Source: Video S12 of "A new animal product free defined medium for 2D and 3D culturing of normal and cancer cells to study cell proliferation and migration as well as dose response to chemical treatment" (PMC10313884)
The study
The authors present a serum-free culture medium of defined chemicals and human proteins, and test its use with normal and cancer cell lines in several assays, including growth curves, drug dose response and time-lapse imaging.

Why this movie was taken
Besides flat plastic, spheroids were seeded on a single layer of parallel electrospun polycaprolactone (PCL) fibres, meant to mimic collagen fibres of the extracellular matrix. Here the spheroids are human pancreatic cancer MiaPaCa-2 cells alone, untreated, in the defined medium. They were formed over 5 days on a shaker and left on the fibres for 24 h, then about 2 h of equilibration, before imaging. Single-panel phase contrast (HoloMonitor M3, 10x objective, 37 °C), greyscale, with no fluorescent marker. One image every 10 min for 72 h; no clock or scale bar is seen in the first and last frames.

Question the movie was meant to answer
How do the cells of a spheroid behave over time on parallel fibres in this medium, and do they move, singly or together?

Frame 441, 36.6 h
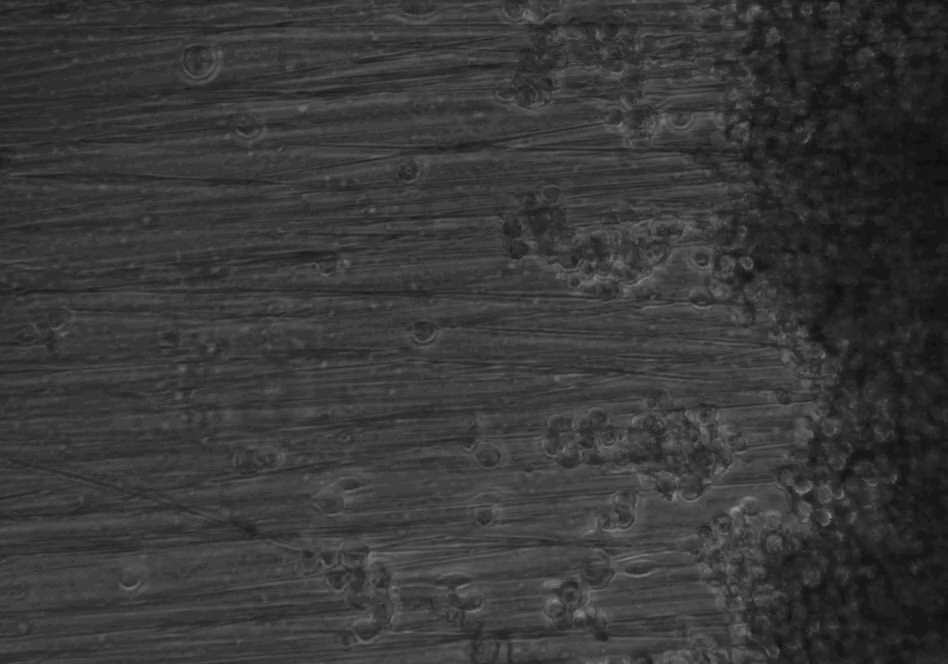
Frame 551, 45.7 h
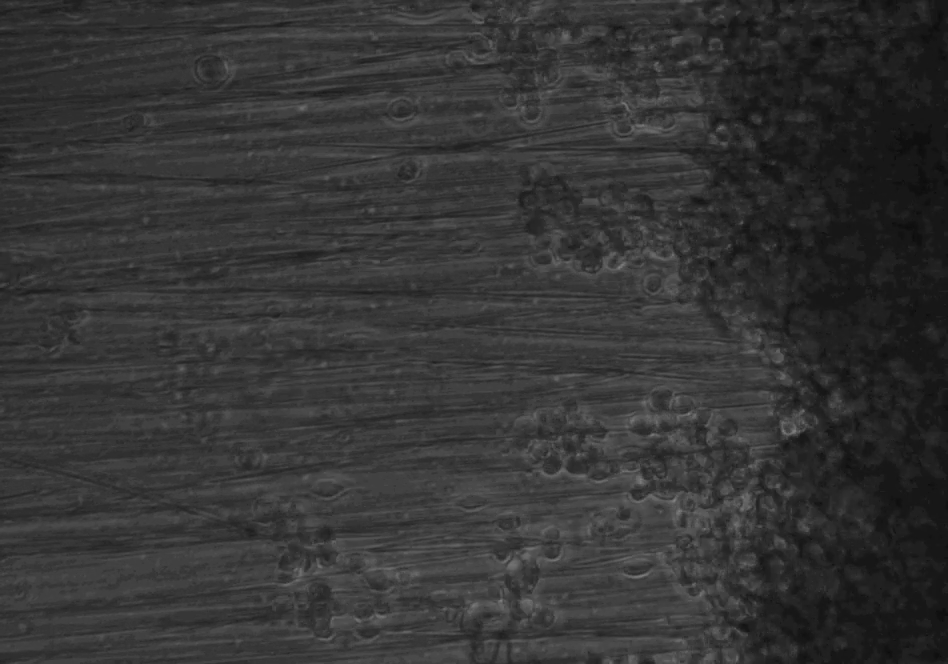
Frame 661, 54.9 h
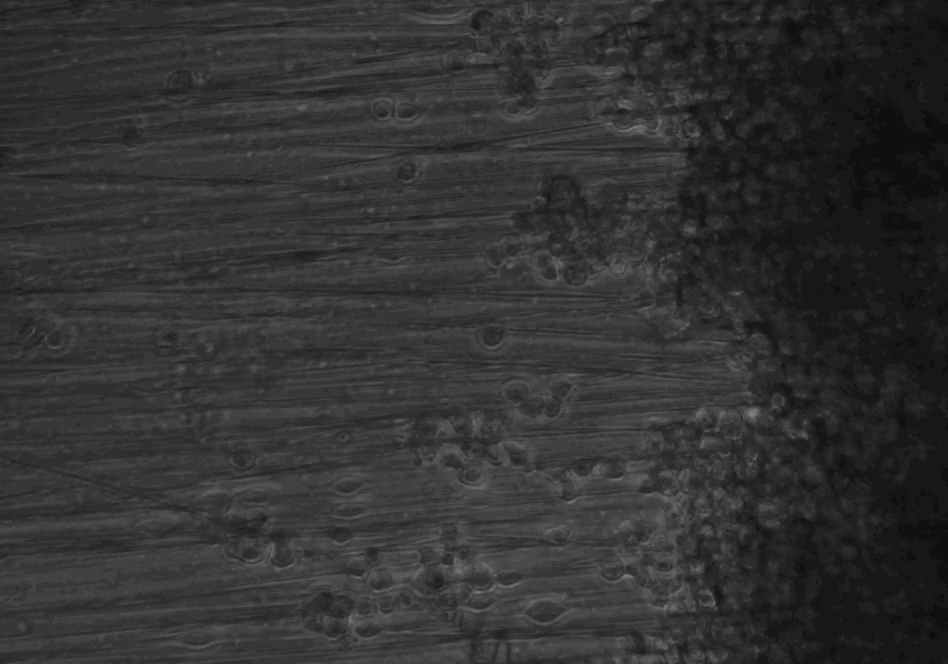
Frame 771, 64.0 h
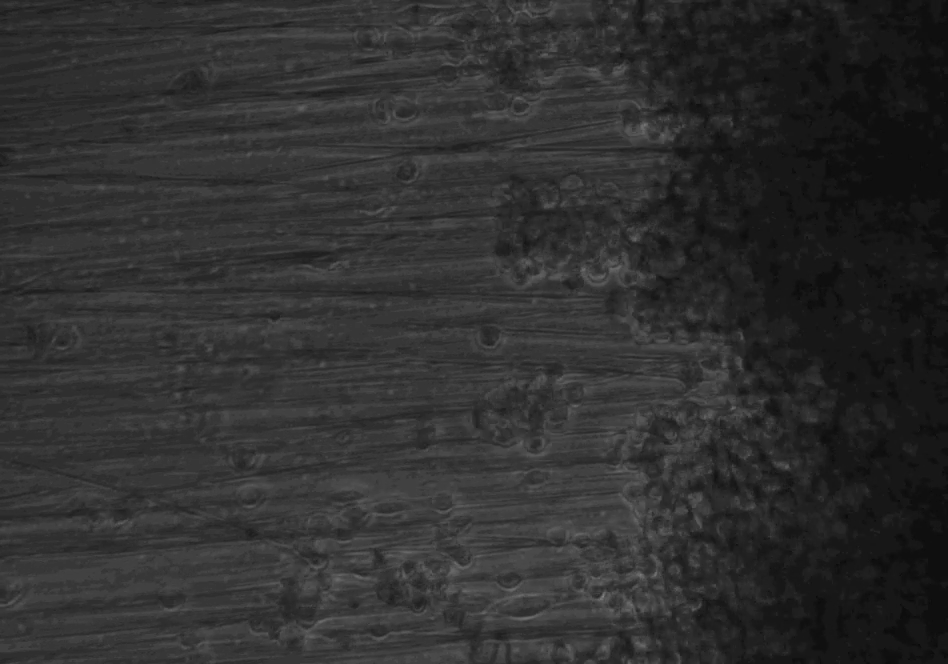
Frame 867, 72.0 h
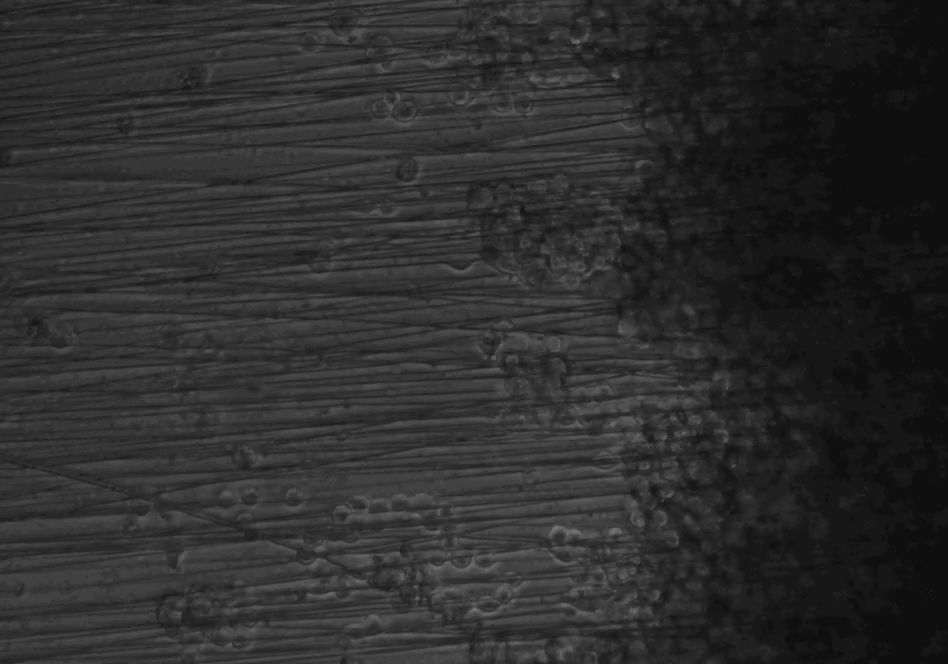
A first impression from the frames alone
Compact multicellular cluster detaches and travels out of the field at near single-cell speed. The frames show several cells gathering into a compact cluster by about 61 h and leaving the field by about 63.5 h, while the rest of the group and nearby round cells stay near their places. From the notes, it moves at about four cell diameters an hour, compared with about six for the escaping single spindle cell and far below one for the spheroid margin. Cells that mostly cycle between clumping and scattering here move as a lasting unit, with a thin process ahead. Inference: one or a few gripping cells may tow poorly adherent passengers, or the whole cluster may polarise. Collective cluster migration is known in other carcinomas, but its speed and sudden onset here are unexplained.

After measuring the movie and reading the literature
A clump of cancer cells suddenly travels together
In one film, a clump of pancreatic cancer cells that had sat still for hours suddenly moved together along the fibres and out of view; in one earlier event a long moving cell entered another parked clump, which then shifted the same way until that cell left, so one cell may tow others, though this was not tested.

Who pulls could not be tested: the movie has no label or force data, and two of three member tracks failed. What is shown is the movement.

Outside the spheroid, most MiaPaCa-2 cells here gather, scatter and move back and forth. Near the oblique fibre a dark clump holds its place from about frame 601. Between frames 733 and 735 it starts to move left, and by frames 763-765 it has left the field. Kymographs show one straight diagonal. The centroid moves at 88-102 px/h, and front and rear edges at about 80 and 95 px/h, near 4 cell diameters per hour. One member track gives only 60 px/h. Single fast cells reach 121-192 px/h, so 'near single-cell speed' is generous. Width stays at 58-81 px. Fibres are still, and five of five neighbours moved 25 px or less while the cluster crossed more than 200 px. This is not flow.

The group has about five to seven bodies by eye, a thin process ahead and a thread behind, to a cell that stays.

One earlier event bears on the cause. At frames 297-311 a long spindle cell leaves the spheroid margin and runs into a clump parked at x about 500. The clump then shifts in the same direction. The spindle comes out at frames 327-333 and continues alone; the clump reverses. So the 'escaping single spindle cell' of the first reader may have been moving others shortly before. This favours towing by one cell. But the clump went back at about 100 px/h with no spindle visible in it, a small round cell was faster than the spindle, and the spindle's speed did not differ reliably with and without the clump. I therefore put towing at about even odds for the late cluster, where no tractor is seen to enter or leave. Several cells pulling together remains a serious rival. The trigger is unknown.

Elsewhere, JIMT-1 cells on fibres give fast single cells and an attached strand; on flat plastic one MiaPaCa-2 spindle carries small bodies outward. No other movie has MiaPaCa-2 on fibres.

The paper mentions collective back-and-forth movement and bulk movement, but, in the passages and figures read, not this event. Leader cells on aligned collagen and moving clusters are known. This is a new case of a known kind, from one cluster; the single pick-up and release deserves a labelled repeat.

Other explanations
Whole cluster polarises and all, or several, cells pull (about 35%): for, joint onset of several bodies, large round cells at the front, constant width, and the earlier clump's return at about 100 px/h without the spindle; against, many members look round and stacked, and the earlier clump's outward motion ended when one cell left.
Independent cells moving at the same time (about 10%): for, cells here often move singly and 2 of 3 identities were lost; against, compact group, joint onset and exit.
Trigger by division or re-spreading of the large round cell (compatible with the first two, about 20%): one large round cell at frames 709-725, two adjacent at 727-733, then movement; division not resolved.
Flow, stage drift or splice (under 2%): fibres and 5 of 5 neighbours stayed.
Fibre slip or recoil carrying the late clump (about 3%): fibre pattern does not move. Recoil of stretched cells is not excluded for the earlier clump's return.

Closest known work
Nearest opened: PMC10760762 (passages): leader cells in tumour organoids/clusters protrude along aligned collagen with higher traction and larger focal adhesions, elongating the cluster. Same: leader gripping aligned fibres. Differs: breast organoids in collagen; the passages read report no leader leaving its load. What is left as new: one parked clump that sets off suddenly on synthetic fibres, and one pick-up-and-release event, in MiaPaCa-2.
PMC10313884 (source, passages): same movie; collective and bulk movement in general.
PMC10483614 (opened, passages): clusters of many cancer lines move directionally towards each other through actin-rich protrusions. Differs: 3D Matrigel, clusters merge.
PMC4236463 (opened, passages): individually tracked breast cells on aligned electrospun nanofibres, MDA-MB-231 about 30 um/h. Differs: no clusters in the passages read.
PMC5382290, PMC13568528, PMC13117676 (search abstracts only, not opened): border-cell running by external protrusions; model of leader-follower clusters; leader-follower coupling in cell trains.

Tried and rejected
Drift, splice and flow: rejected. New cell arriving from x about 310 as the main mover, suggested by the kymograph: rejected, since the cell at (308,555) stays; only a small trailing body joins from below. Load-dependent speed of the spindle: not supported, errors overlap and the track mixes in clump cells. Tracking individual members: failed for 2 of 3, and the third gives a lower speed of about 60 px/h. Purely passive cargo: weakened by the earlier clump's return at about 100 px/h. Weak attachment of passengers and giant or polyploid tractor: not testable without labels. S11: fast single cells and an attached strand, no detached cluster. S8: nothing comparable in 16 frames.

